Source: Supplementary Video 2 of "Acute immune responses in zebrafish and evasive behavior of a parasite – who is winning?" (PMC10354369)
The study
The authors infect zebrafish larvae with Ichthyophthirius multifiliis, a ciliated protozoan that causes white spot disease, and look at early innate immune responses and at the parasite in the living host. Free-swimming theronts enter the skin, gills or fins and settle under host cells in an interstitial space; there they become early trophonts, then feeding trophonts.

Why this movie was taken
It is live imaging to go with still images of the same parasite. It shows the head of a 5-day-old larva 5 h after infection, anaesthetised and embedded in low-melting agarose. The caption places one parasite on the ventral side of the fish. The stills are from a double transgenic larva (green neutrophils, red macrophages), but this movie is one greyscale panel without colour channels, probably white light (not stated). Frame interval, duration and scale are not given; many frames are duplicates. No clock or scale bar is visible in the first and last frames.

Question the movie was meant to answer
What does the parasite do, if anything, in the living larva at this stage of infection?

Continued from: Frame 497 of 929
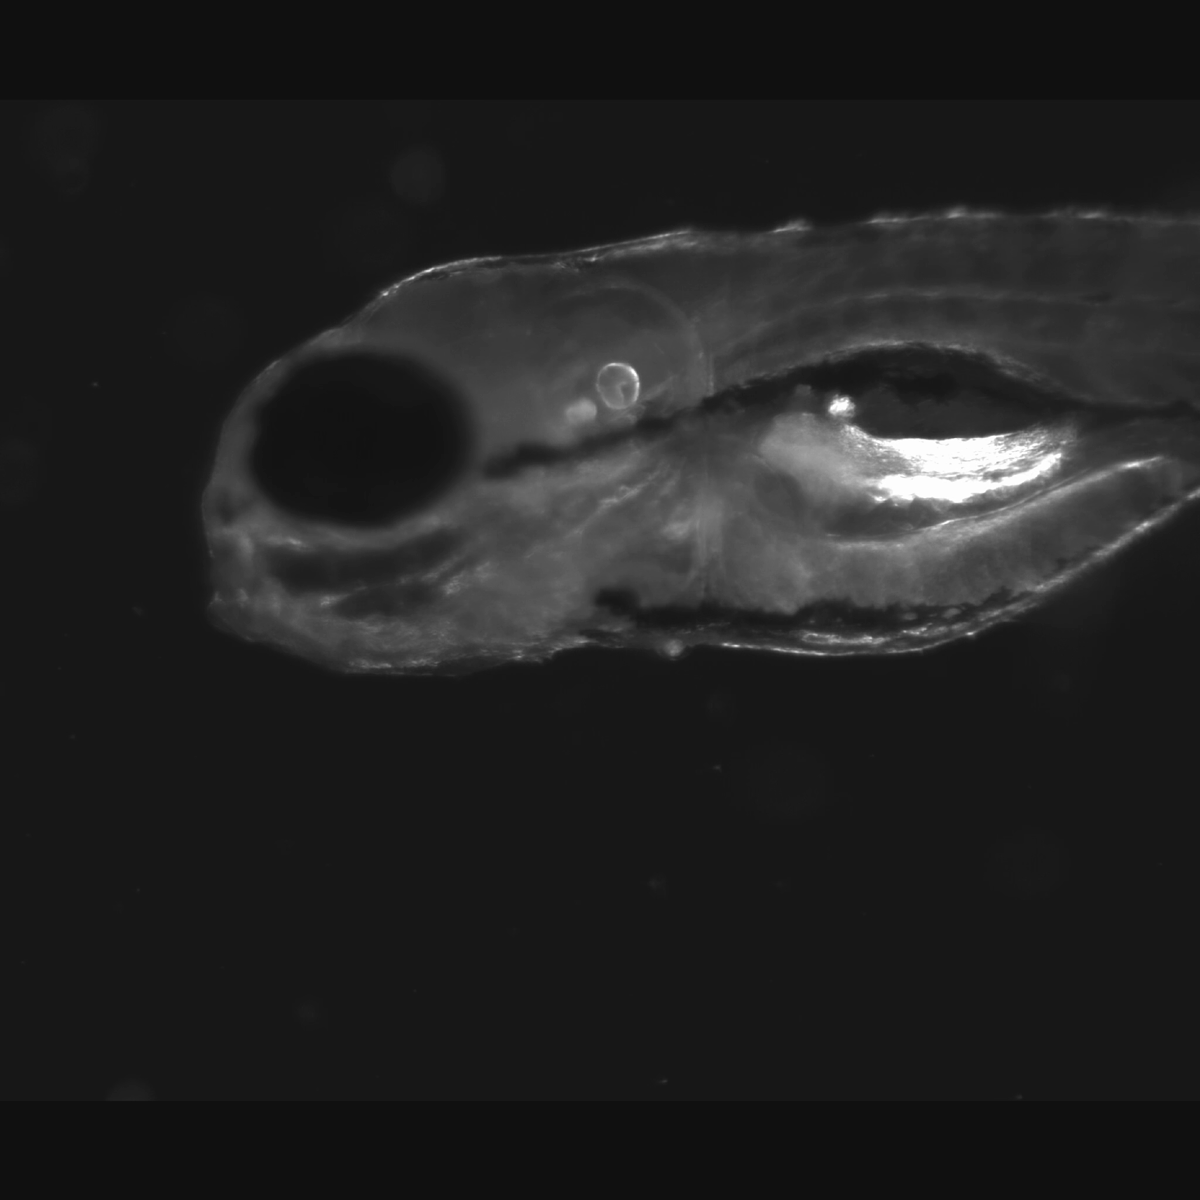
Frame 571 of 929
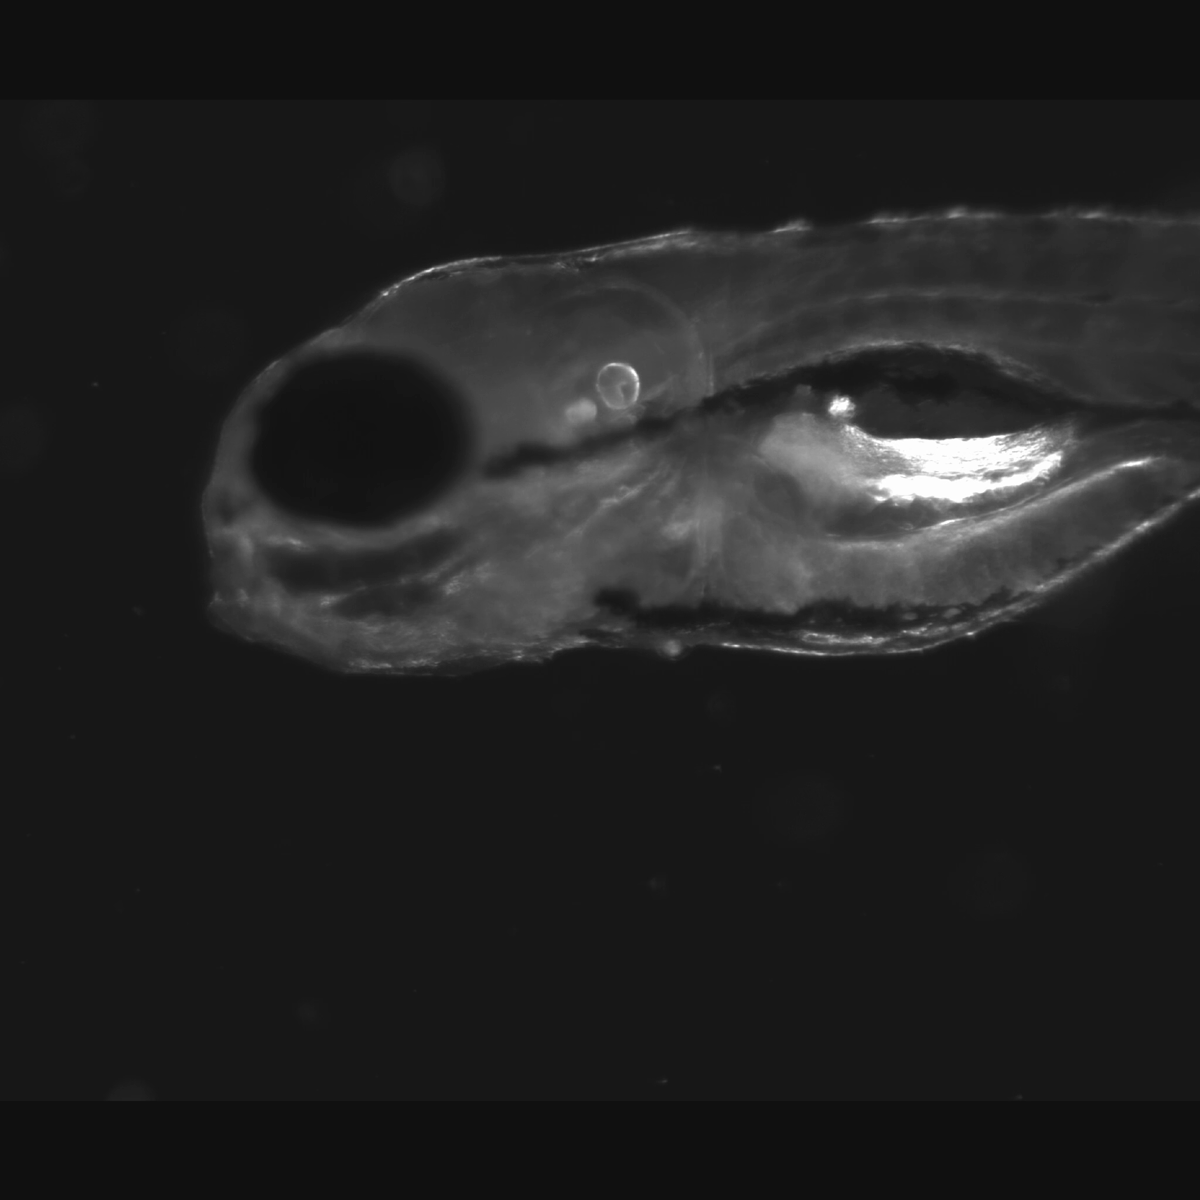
The parasite rocks back and forth. Its patches swing a little one way and then back by less than a quarter turn, and the net rotation over the interval is small. Its appearance changes more than this rocking alone explains, so some turning is probably out of the plane we see. The ciliate thus stays active while going nowhere, and remains centred in the same skin.

The third gut wave crosses the tailward half of the intestine's upper border. Its dip moves steadily from the crest toward the swim bladder's reflective lining, and the brightest stretch of wall moves headward with it. This is the third time a dip has followed this path. The repetition makes a headward contraction wave in the gut muscle the best reading, although the gut's lower wall does not visibly close in.

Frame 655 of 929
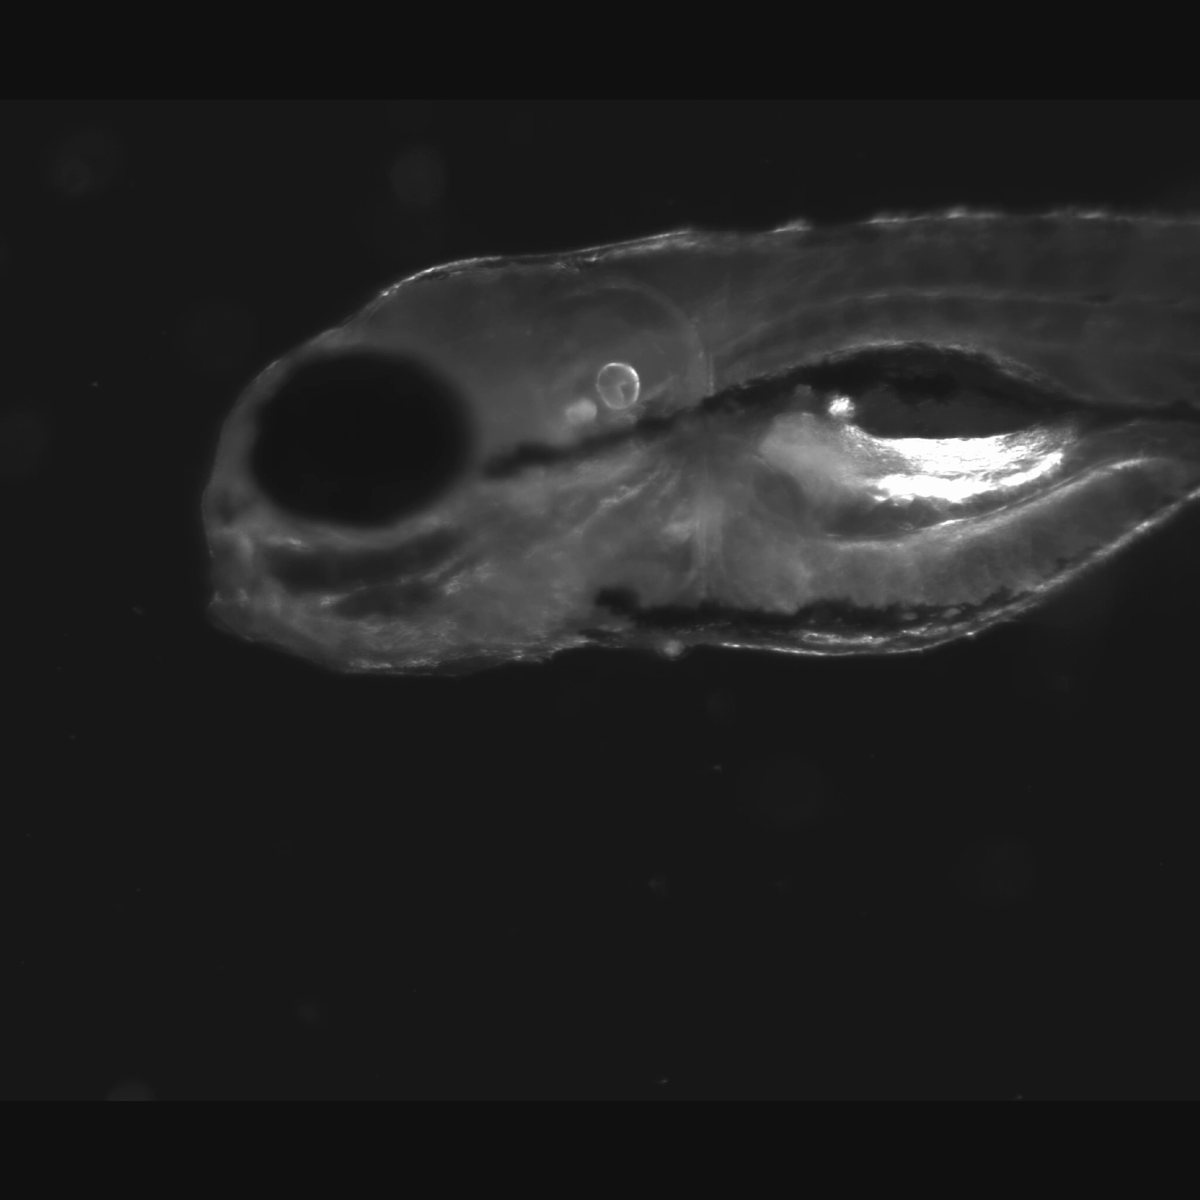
The parasite shows little net rotation in the plane we see, yet its contents keep rearranging from one moment to the next. A simple turn matches these changes less well than at any earlier time, so the cell is probably rolling about a different axis, with its near surface passing across our view. A focus change could add to this, but the skin on either side stays sharp. The cell remains in its pocket without migrating or enlarging.

The third gut wave leaves the tailward half of the intestine's upper border and weakens beneath the swim bladder's reflective lining. The crest behind it recovers and stays raised, ending as a softer shoulder, and no new dip starts there in this stretch. The wall ahead shows two thin parallel edges as the wave arrives. The gut is between waves at its tailward end.

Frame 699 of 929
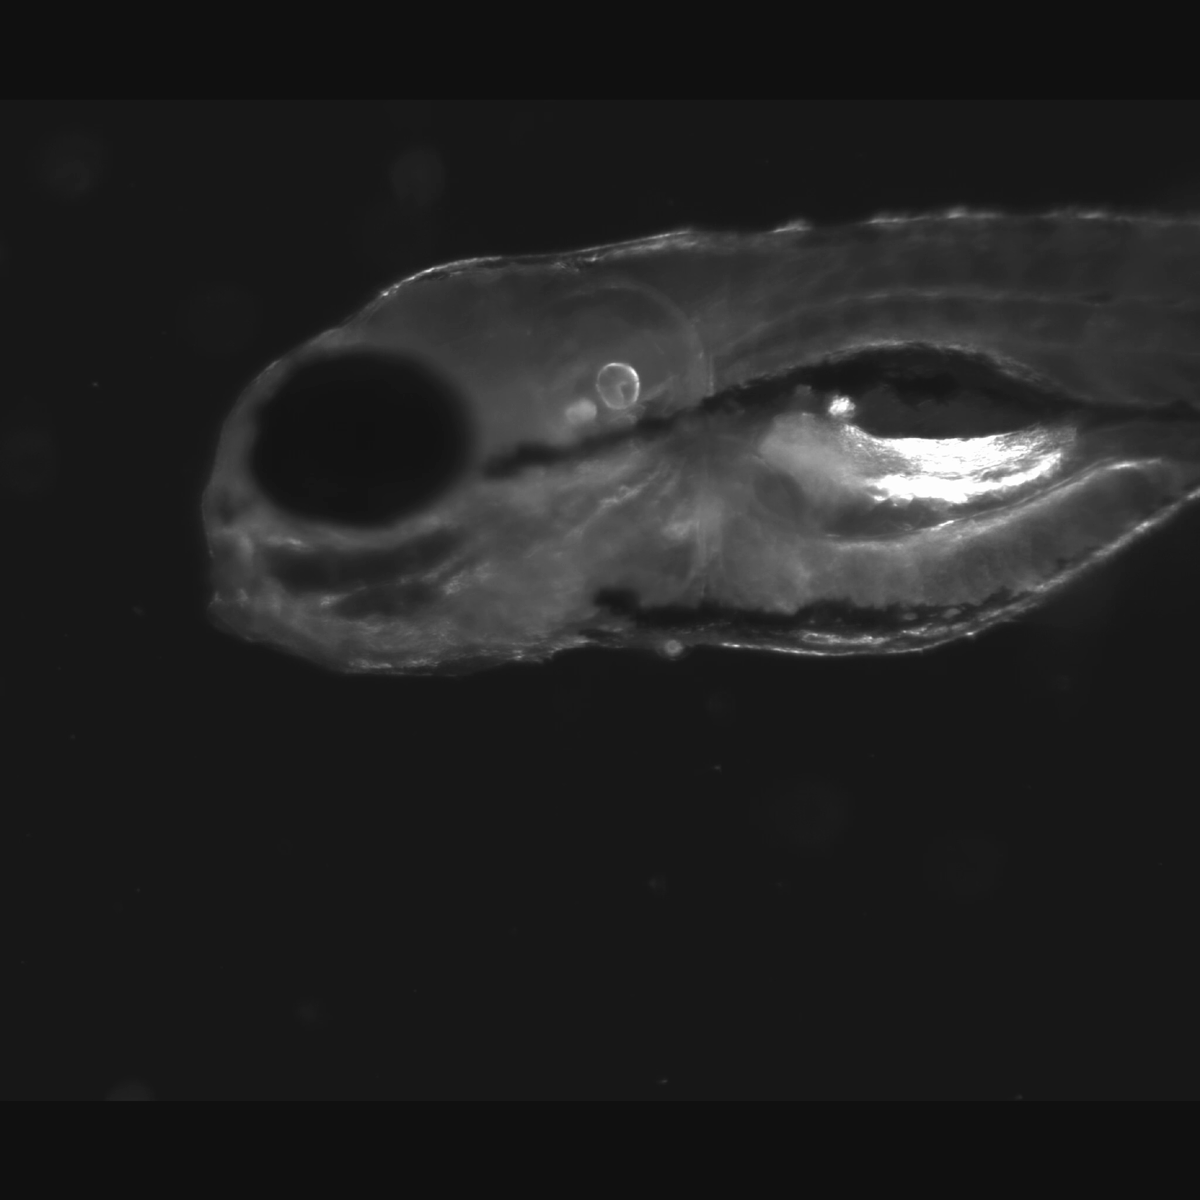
The parasite starts turning steadily again, by about a quarter turn, with its outer edge sweeping toward the head. Its clearer rim around a bright interior circles as one pattern, so the rotation is once more about an axis roughly facing us. After the long stretch of rocking and probable rolling, this shows the cell is still active and can settle into one direction.

The third gut wave reaches the front of the intestine's upper border beneath the swim bladder, and at the very end of the interval the tailward crest begins to fall again. Before it does, the crest draws out into a flatter line with a thin, bright edge. The wave's timing accounts for the changes in both regions, including the slight change at the tailward tip of the swim bladder's reflective lining beside it.

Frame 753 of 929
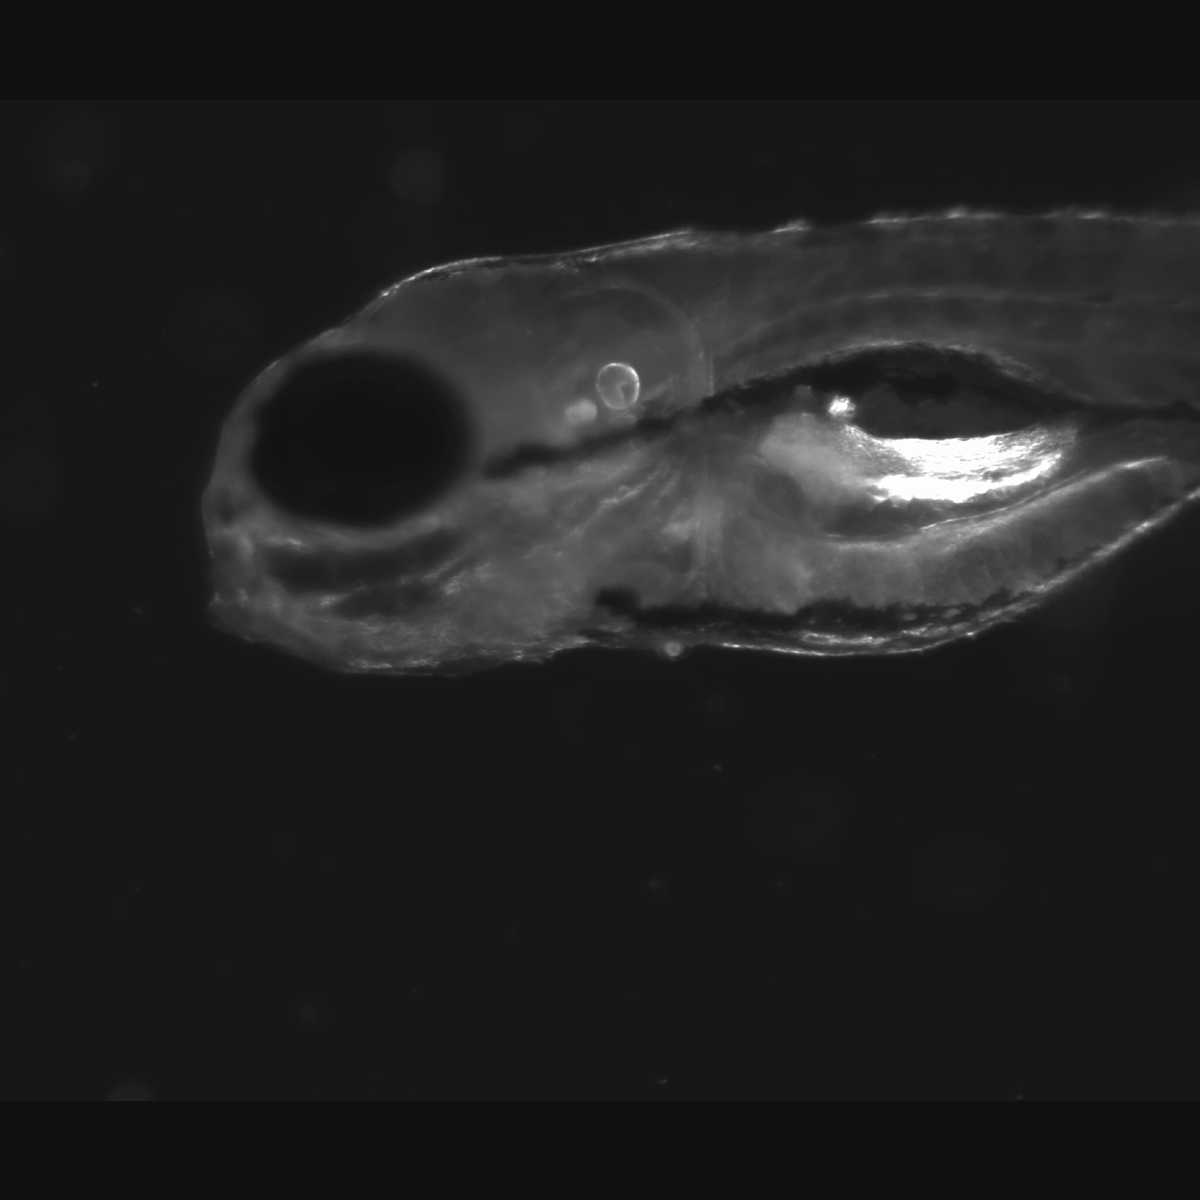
The parasite turns faster in the same direction and covers a little under half a turn, its outer edge sweeping toward the head. The patches inside it circle in order, and its centre stays within a small fraction of the cell's width. The rotation is now as fast as in its earlier runs, yet the pocket holds it in place.

The fourth gut wave runs through the tailward crest of the intestine's upper border. The crest drops toward the belly into a rounded, downturned shoulder, and the dip starts to move headward, while the previous wave is still fading at the front, where the wall separates into two thin, nearly parallel edges. Each wave has begun as its predecessor reaches the front, which fits a slow pacemaker-like rhythm in the gut wall, although its source cannot be seen here.

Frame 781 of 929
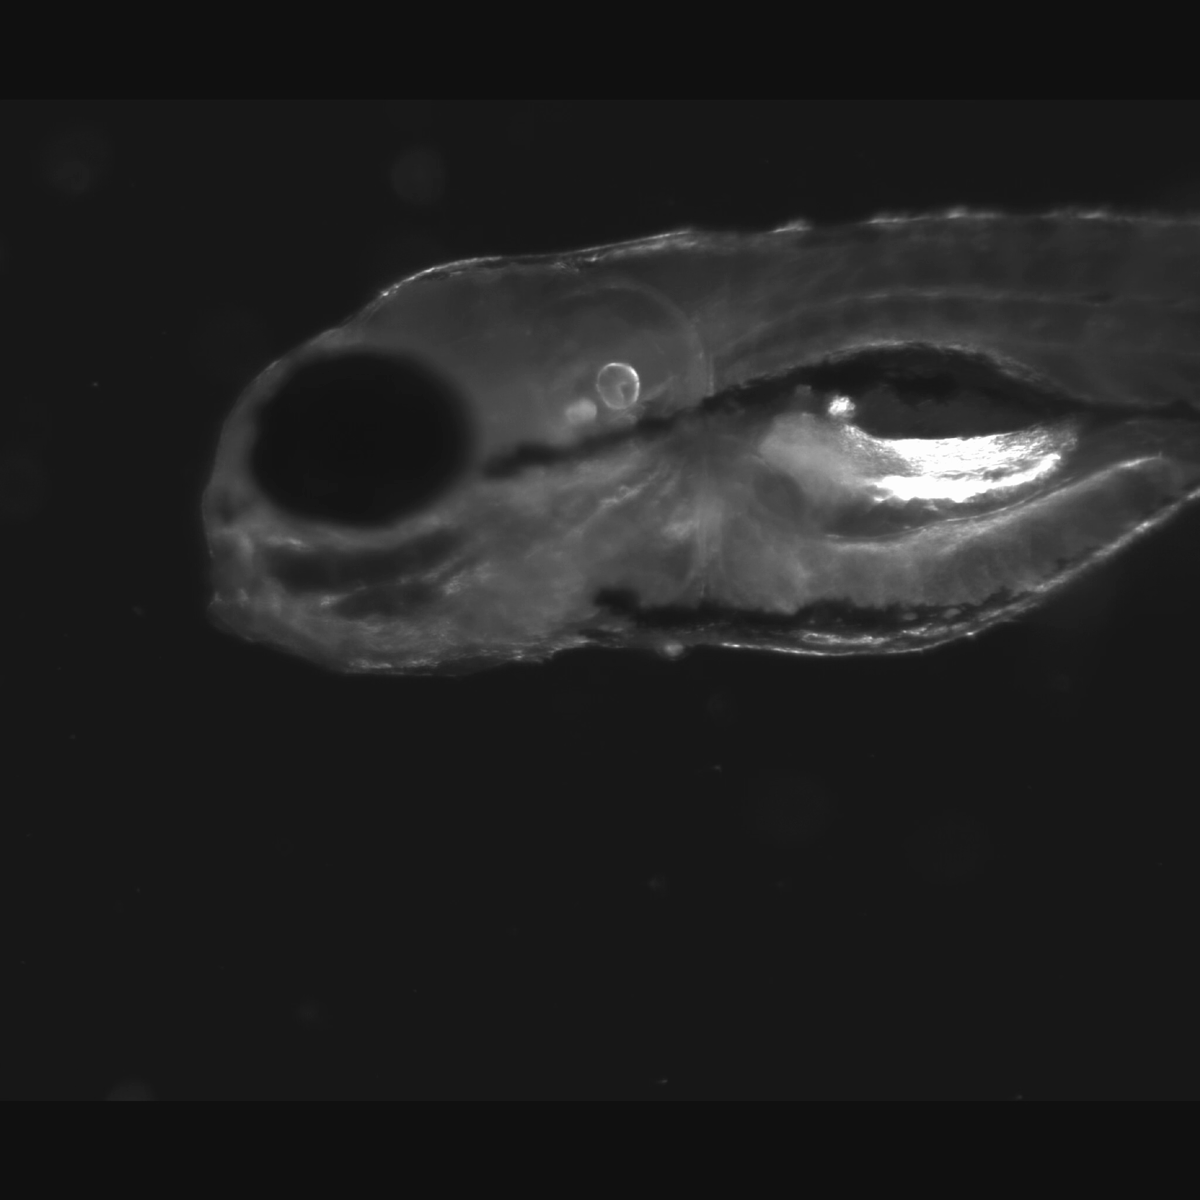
The parasite makes one of its fastest turns in the movie so far, between a fifth and two fifths of a turn in a short interval, its outer edge still sweeping toward the head. The rapid change of its rim and bright interior is this rotation, and the exact amount is uncertain because the pattern is hard to match at this pace. The cell may also tilt briefly. It remains anchored in the belly skin at the same size.

The fourth gut wave advances from the crest toward the swim bladder's reflective lining, so the crest behind it begins to sharpen again while the paired thin edges beneath the swim bladder persist along a smoother curve. Its direction is headward like those before it. The parasite's speeding up has no counterpart in the heart's steady beat.

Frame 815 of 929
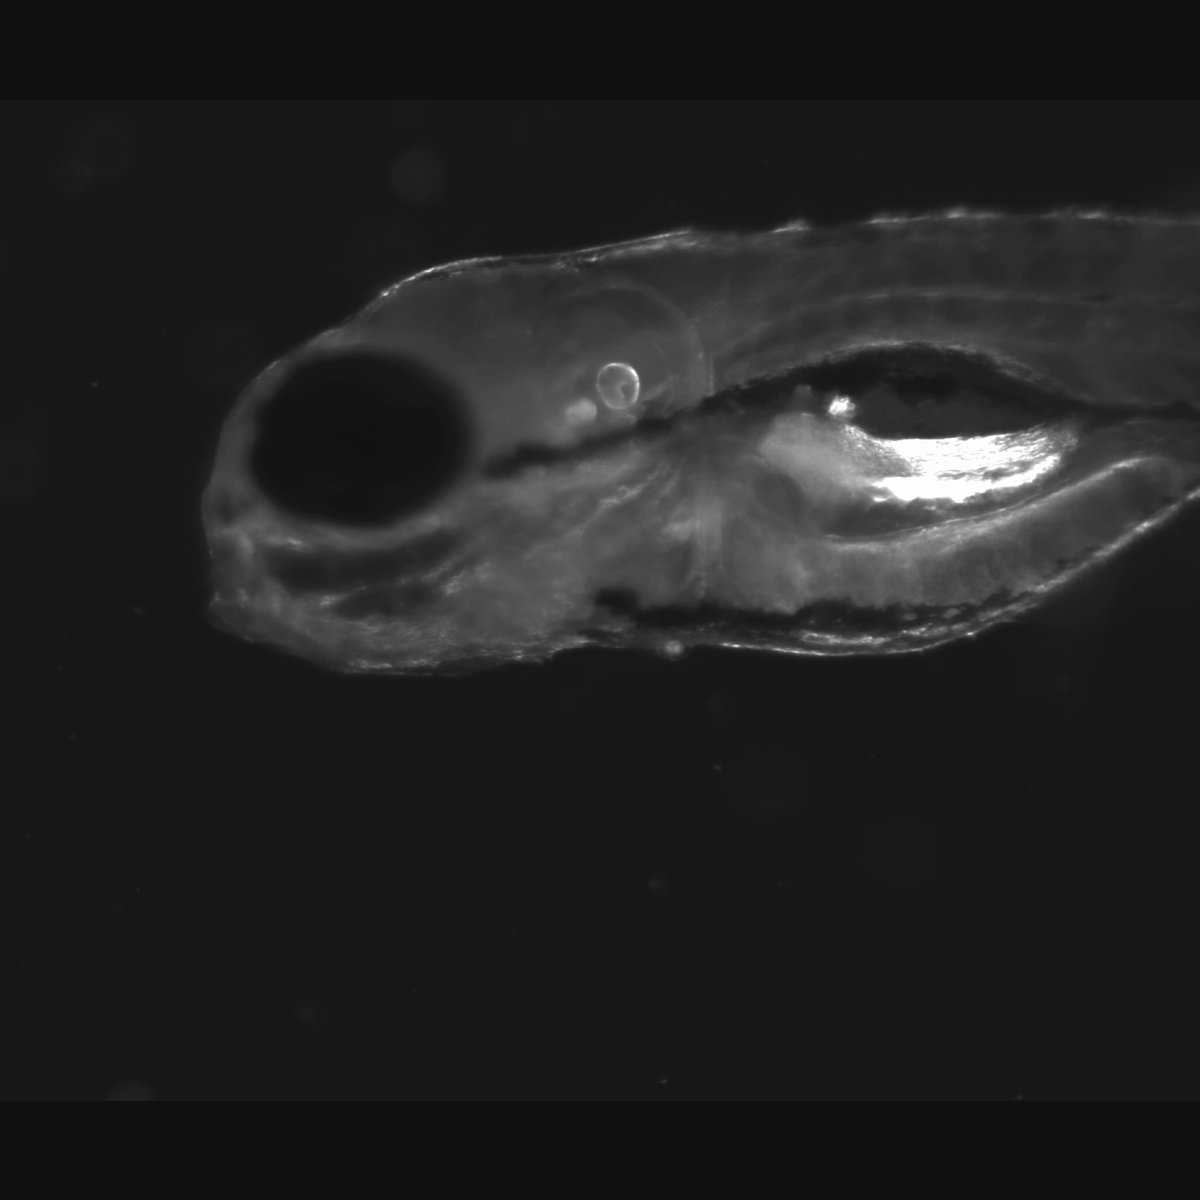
The parasite goes on turning in the same direction by about a third of a turn, its outer edge sweeping toward the head. The run has now lasted since about frame 660 without a reversal, much longer than the earlier spells in one direction. The ciliate is therefore vigorously active inside its pocket while its place in the skin does not change.

The fourth gut wave crosses the stretch of the intestine's upper border just behind the swim bladder's reflective lining, and the crest it has left broadens into a smoother shoulder as it recovers.

Behind the gill region, the faint vertical band of tissue that looks more distinct at some moments is moving with the heartbeat. It brightens and fades at the heart's own rhythm, as it has throughout, so it is probably tissue at the shoulder girdle or fin base nudged by the heart beside it, and not a lasting shift of the fin.

